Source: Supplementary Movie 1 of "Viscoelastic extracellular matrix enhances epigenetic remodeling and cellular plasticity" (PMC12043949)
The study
The authors grow primary ear fibroblasts from adult mice on alginate hydrogels coupled to RGD adhesion peptides. The gels differ in stiffness and in whether they are elastic or viscoelastic (stress-relaxing). The authors test how these properties affect the nucleus, chromatin and reprogramming into other cell types. For induced neuronal (iN) cells, fibroblasts receive doxycycline-inducible lentiviral Brn2, Ascl1 and Myt1l and are then kept in neuronal medium.

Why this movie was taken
It is part of the functional check of the iN cells and shows cells on a 2-kPa elastic gel; a companion movie shows a 2-kPa viscoelastic gel. It is a single greyscale panel of calcium imaging, where brightness reports the calcium signal. The indicator, microscope, culture age at filming and any stimulation are not stated in the text available. The printed clock runs from 00:00:00 to 00:00:11, read here as hours:minutes:seconds (about 11 s, 21 frames). No scale bar is visible in the first and last frames.

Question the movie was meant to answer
Does the calcium signal in iN cells on this substrate change over time, and if so, in which cells and with what pattern?

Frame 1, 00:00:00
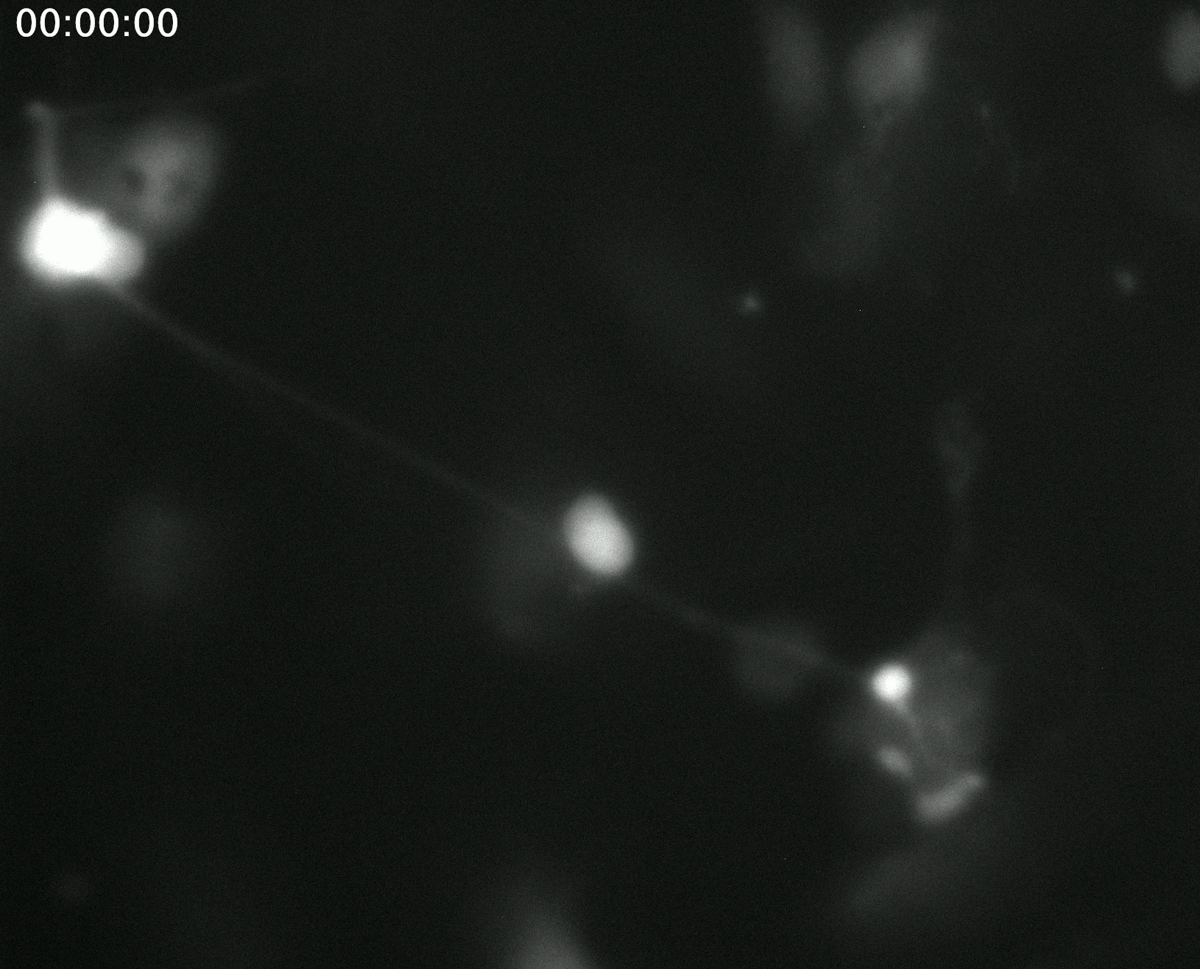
These are fibroblasts that Brn2, Ascl1 and Myt1l have been pushing toward a neuronal fate on a soft elastic gel, and the film asks whether their cytosolic calcium behaves like a neuron's. In neurons generally, depolarisation opens voltage-gated calcium channels, calcium rises within milliseconds to tens of milliseconds, and pumps and exchangers clear it over a fraction of a second to seconds. Eleven seconds could therefore catch a few transients, if the cells are excitable and either active or stimulated.

At the start, one cell has a neuron-like form: a compact, very bright soma with a short, thick process and a long, thin neurite. The neurite runs toward an oval bright body, and a similar thread continues from there to a small, round bright body beside a dim, broad cell. The oval body could be a second soma or a swelling along the neurite; the small one could be a bouton-like swelling, a rounded cell or debris. Dimmer, blurred cells nearby lie out of focus and are perhaps incompletely converted fibroblasts.

Brightness differs greatly between cells, but one frame cannot separate high calcium from indicator loading or cell thickness, and the brightest soma looks saturated, which could hide further rises. Only change over time will show activity.

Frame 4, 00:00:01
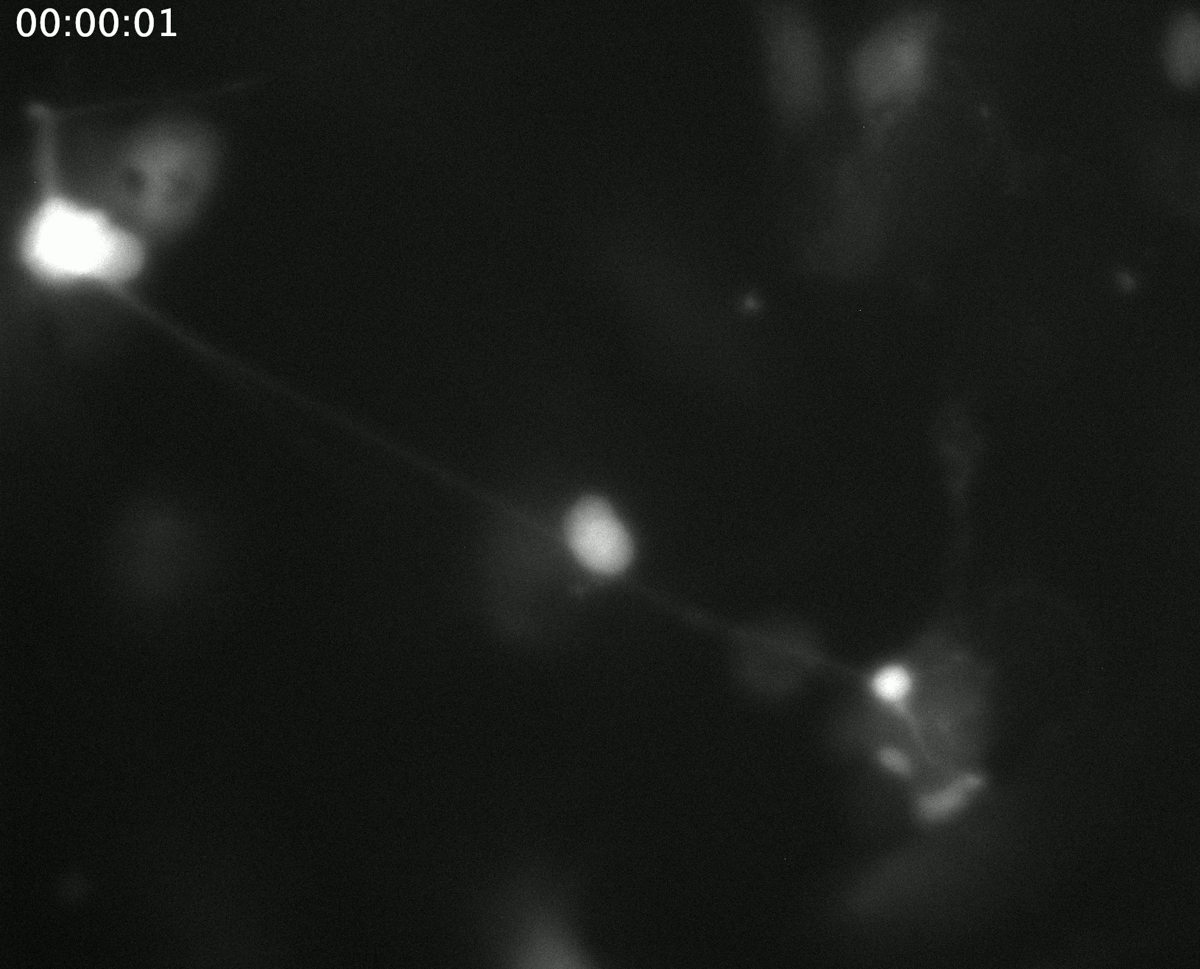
The oval body on the neurite is slowly losing calcium signal in this first second or so, while the neuron-like cell holds steady. The decline is about 5% at the pole farther from the bright soma, against about 1% at the near pole, and general bleaching explains only part of it. A fall confined mostly to one pole suggests the tail of a calcium rise that began before filming, with pumps and exchangers still removing the excess. If so, the oval body is probably a living cell rather than debris.

The long neurite and the thread beyond the oval body show no rise, and the unclipped margin of the bright soma is stable, so the neuron-like cell is probably between events, with calcium leak and removal in balance. A poorly excitable cell would look the same. At roughly half a second per frame a very brief rise could be missed, although many indicators decay slowly enough to leave a tail. The clipped centre of the soma can show nothing.

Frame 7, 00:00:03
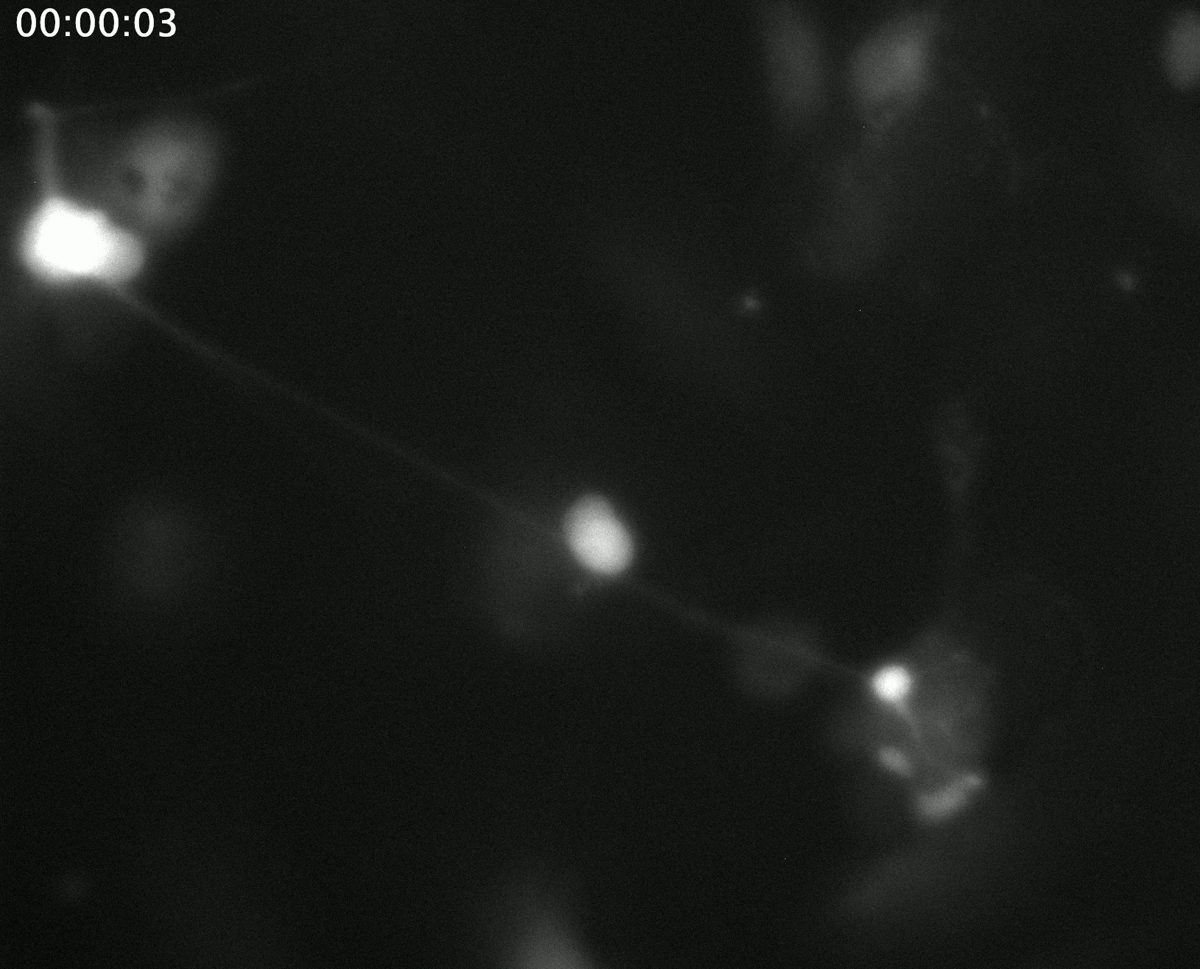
The oval body now fires the first clear calcium transient of the film, which identifies it as a living, active cell. At about 2.2 s its signal jumps by about a fifth within one frame interval, over its whole extent, then falls again. So fast a rise and slower fall would fit an action potential or short burst opening voltage-gated calcium channels, but release from internal stores is possible and voltage was not recorded.

Recovery is uneven. The pole nearer the bright soma loses most of its gain within one frame, with a time constant near half a second, while the far pole takes about two seconds. Calcium clears faster where membrane and pumps are close to a small volume, so the far pole may hold the nucleus or a thicker mass of cytoplasm; two abutting cells would also look like this.

The neurite and the thread beyond show no change as the oval body fires. The oval body is therefore probably a separate cell that the neurite passes over or touches, and its event does not visibly excite the neuron-like cell.

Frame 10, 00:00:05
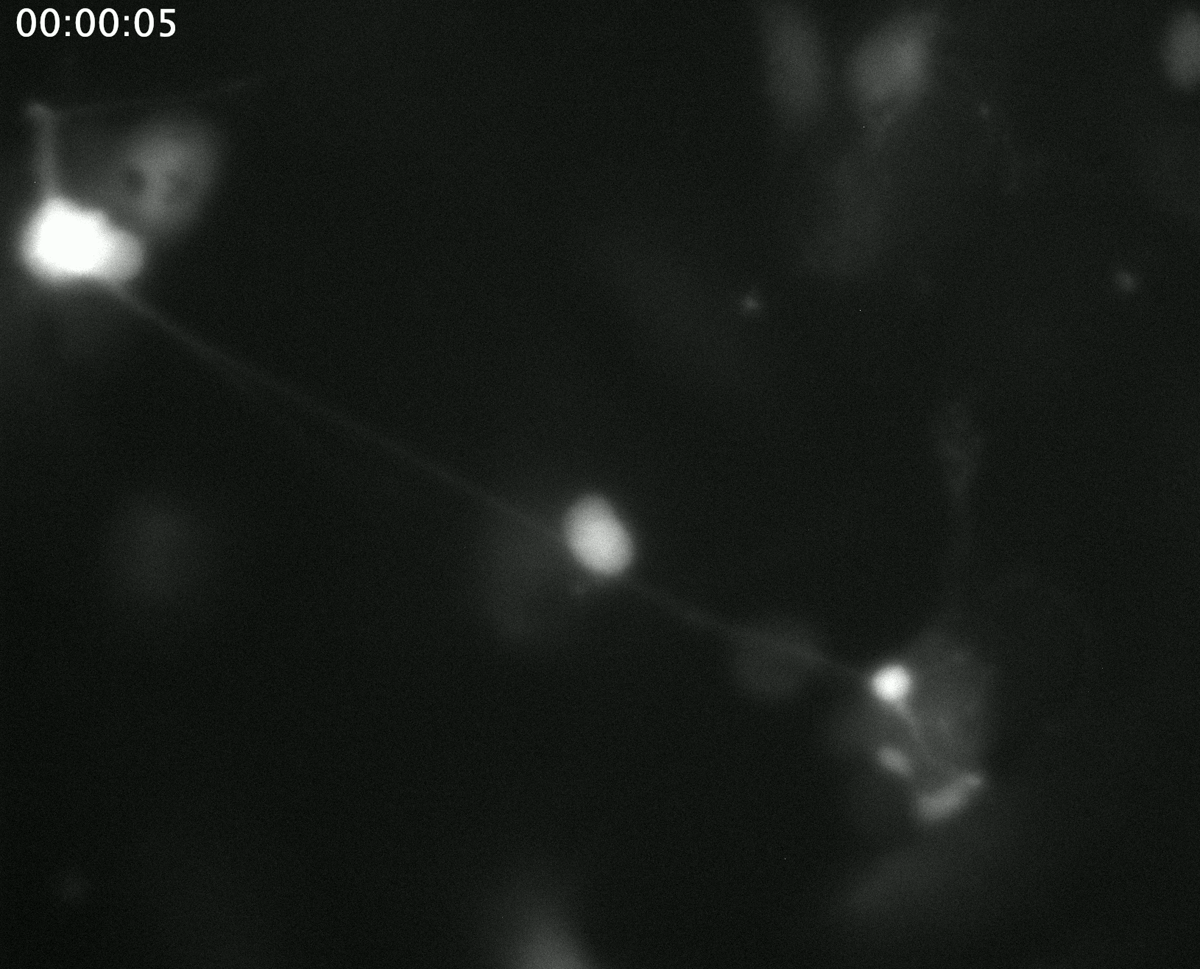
The oval cell completes its calcium recovery, and by about five seconds its signal is back at the level before the transient. The near pole had already settled, so most of the remaining fall is at the far pole. Removal that slows as calcium approaches rest is expected, because pumps and exchangers work more slowly on less calcium; indicator unbinding could shape the tail as well. Bleaching is slower and shared by the whole field, so it cannot account for this local decline.

The neuron-like cell remains quiet: its neurite, the thread beyond the oval cell and the unclipped margin of its soma hold their signal. It may be resting at a stable potential, or have too few sodium or calcium channels to fire, and the resting signal cannot separate these. A dim, out-of-focus area beside the patches near the small round body creeps upward while the rest of the field fades slightly. That could be a slow calcium rise in a non-neuronal cell, though movement out of focus would also do it.

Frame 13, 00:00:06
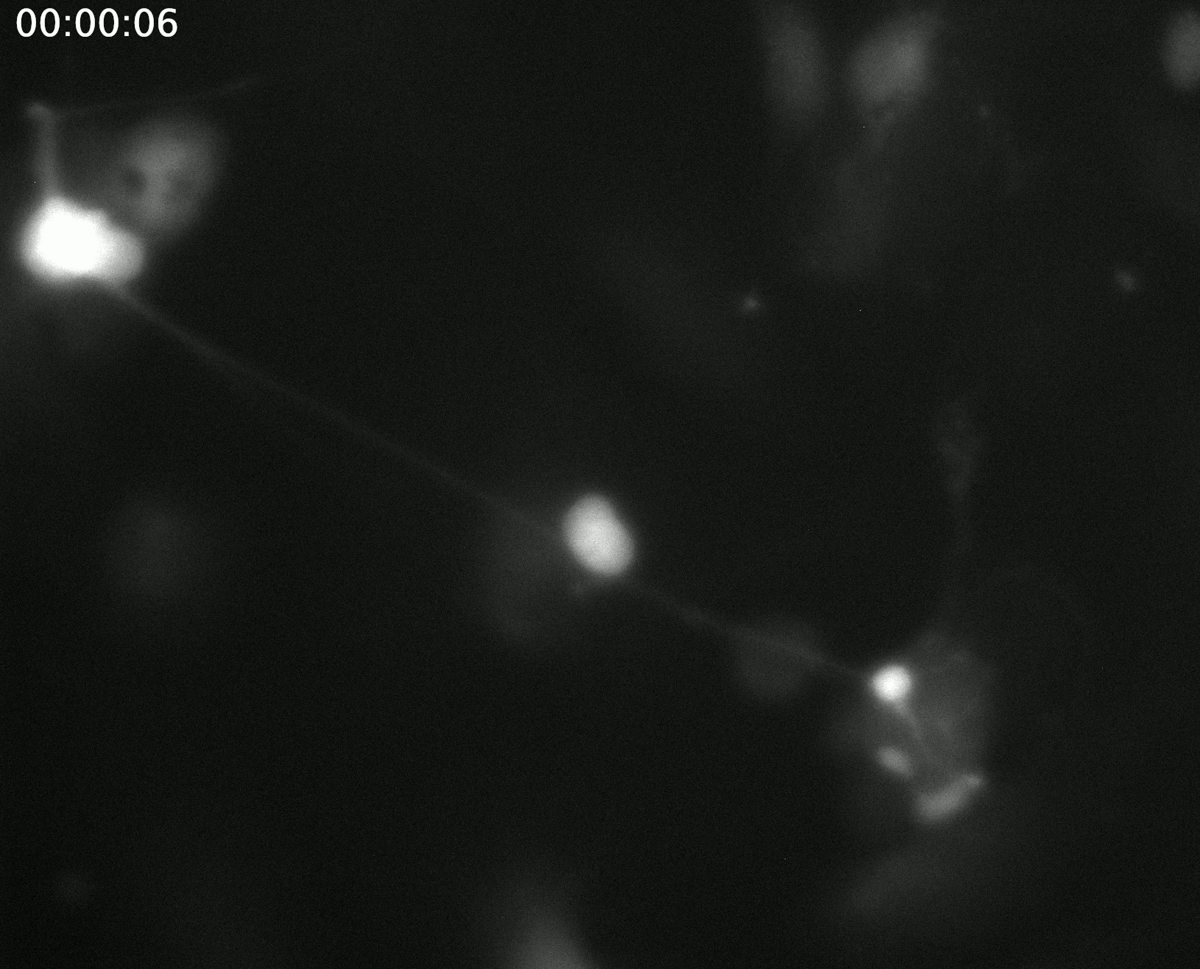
The oval cell begins a second calcium transient at about 6.7 s, some 4.5 s after its first. This time the frame catches an early stage: the pole nearer the bright soma has risen by 15-20%, while the far pole has hardly begun. Calcium therefore first rises on one side of this cell. An action potential would depolarise the whole membrane within milliseconds, so such a difference points to local entry or release followed by diffusion, to a delayed rise in a nucleus at the far pole, or to a second cell abutting the first.

The neuron-like cell stays at its resting level through this onset, with no rise in the neurite, the thread beyond or the soma's unclipped margin. The oval cell's repetition shows activity that the neuron-like cell does not share. The smaller patch near the small round body brightens by about 3%, which is too little to call an event with confidence. Incompletely converted fibroblasts could also release calcium, but in fibroblasts generally such rises last seconds to tens of seconds.

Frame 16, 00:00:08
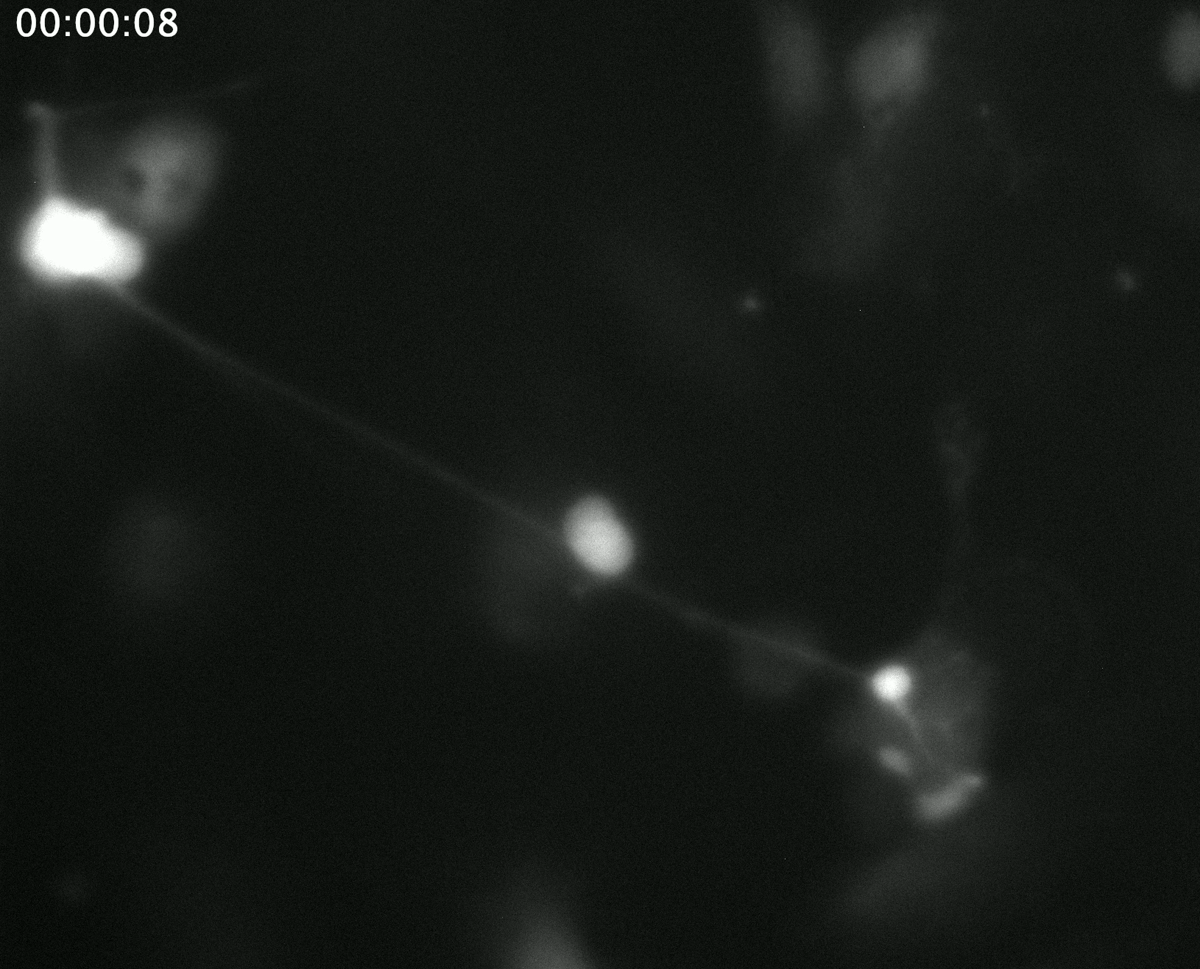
The neuron-like cell now raises its calcium, about a second after the oval cell's second transient began. Near 7.8 s, within one frame interval, its long neurite brightens by roughly 40% over local background, its short thick process brightens slightly, and the saturated area of its soma spreads. The thread beyond the oval cell rises in the same frame, and the strand continuing past the small round body brightens faintly, so all these probably belong to one long neurite. The soma's lobe keeps rising until about 8.4 s, as expected if calcium takes longer to fill a thick compartment. The touching dim cell is nearly steady, which argues against a lamp or focus change.

A rise this abrupt over such a length fits one or more action potentials opening voltage-gated calcium channels; a store-release wave usually spreads more slowly. Voltage was not measured, and spontaneous firing cannot be told from a stimulus.

Before this, the oval cell's rise had reached its far pole, about half a second after the near pole. The oval cell then recovers while the neurite is bright, so its calcium does not follow the neurite's.

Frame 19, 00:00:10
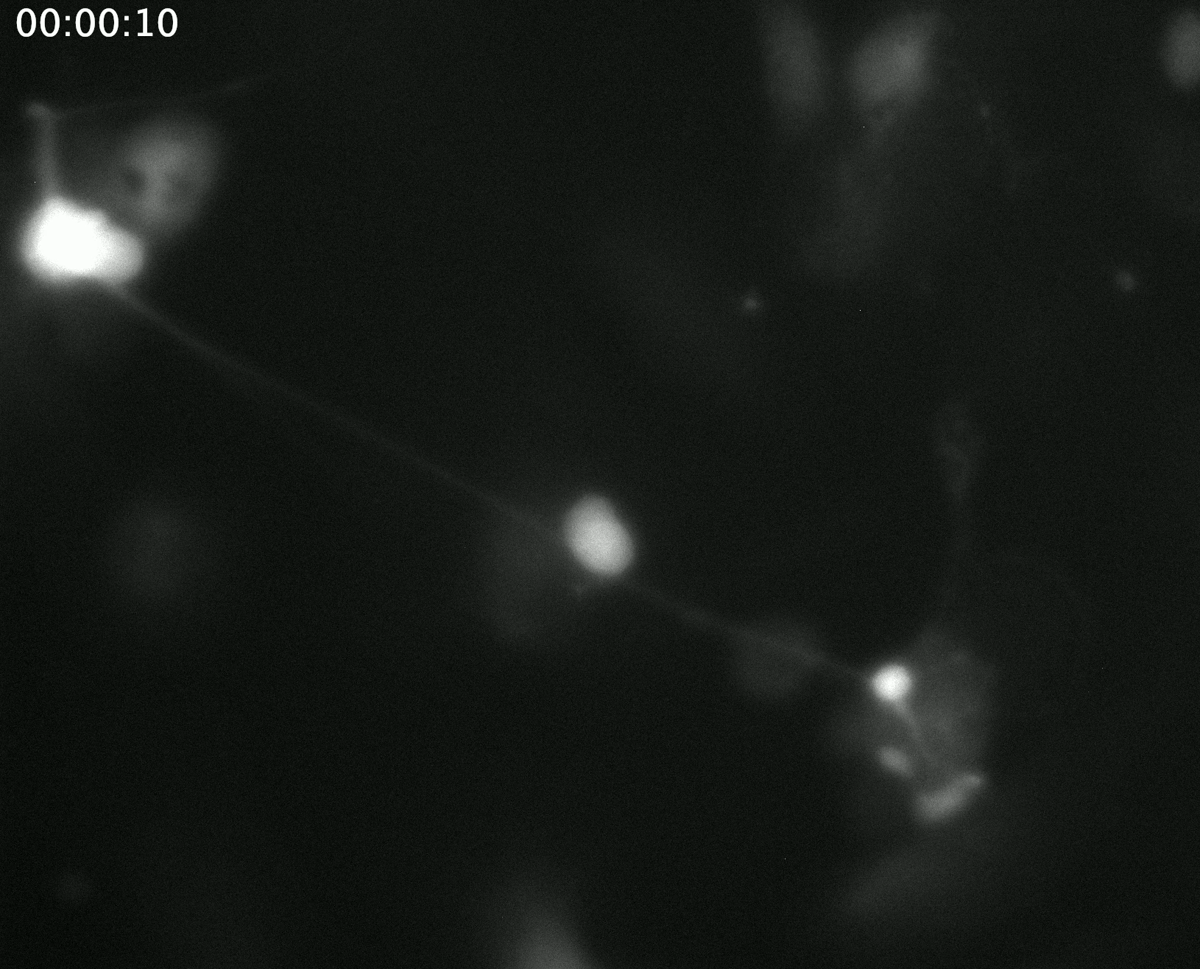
The neuron-like cell is now clearing the calcium it took in, fastest where it is thinnest. The long neurite loses about half its gain by the first frame of this interval and is almost back to rest at ten seconds. The thread beyond the oval cell fades over the same period, a little more slowly, which supports its belonging to this neurite. The soma's lobe still holds about 40% of its rise. A thin process has much membrane, and so many pumps, for its volume, which would give this order; plasma-membrane pumps, sodium-calcium exchange and uptake into the endoplasmic reticulum probably share the work. A slow or heavily loaded indicator would prolong every tail.

The uninterrupted decline argues against continued strong firing, but cannot say whether one spike or a short burst started it. The oval cell also returns to rest, finishing its own second transient. The touching dim cell stays steady, so bleaching or a lamp change is an unlikely cause of the decline. No neighbour rises during these frames, so there is no sign of transmission to another cell.

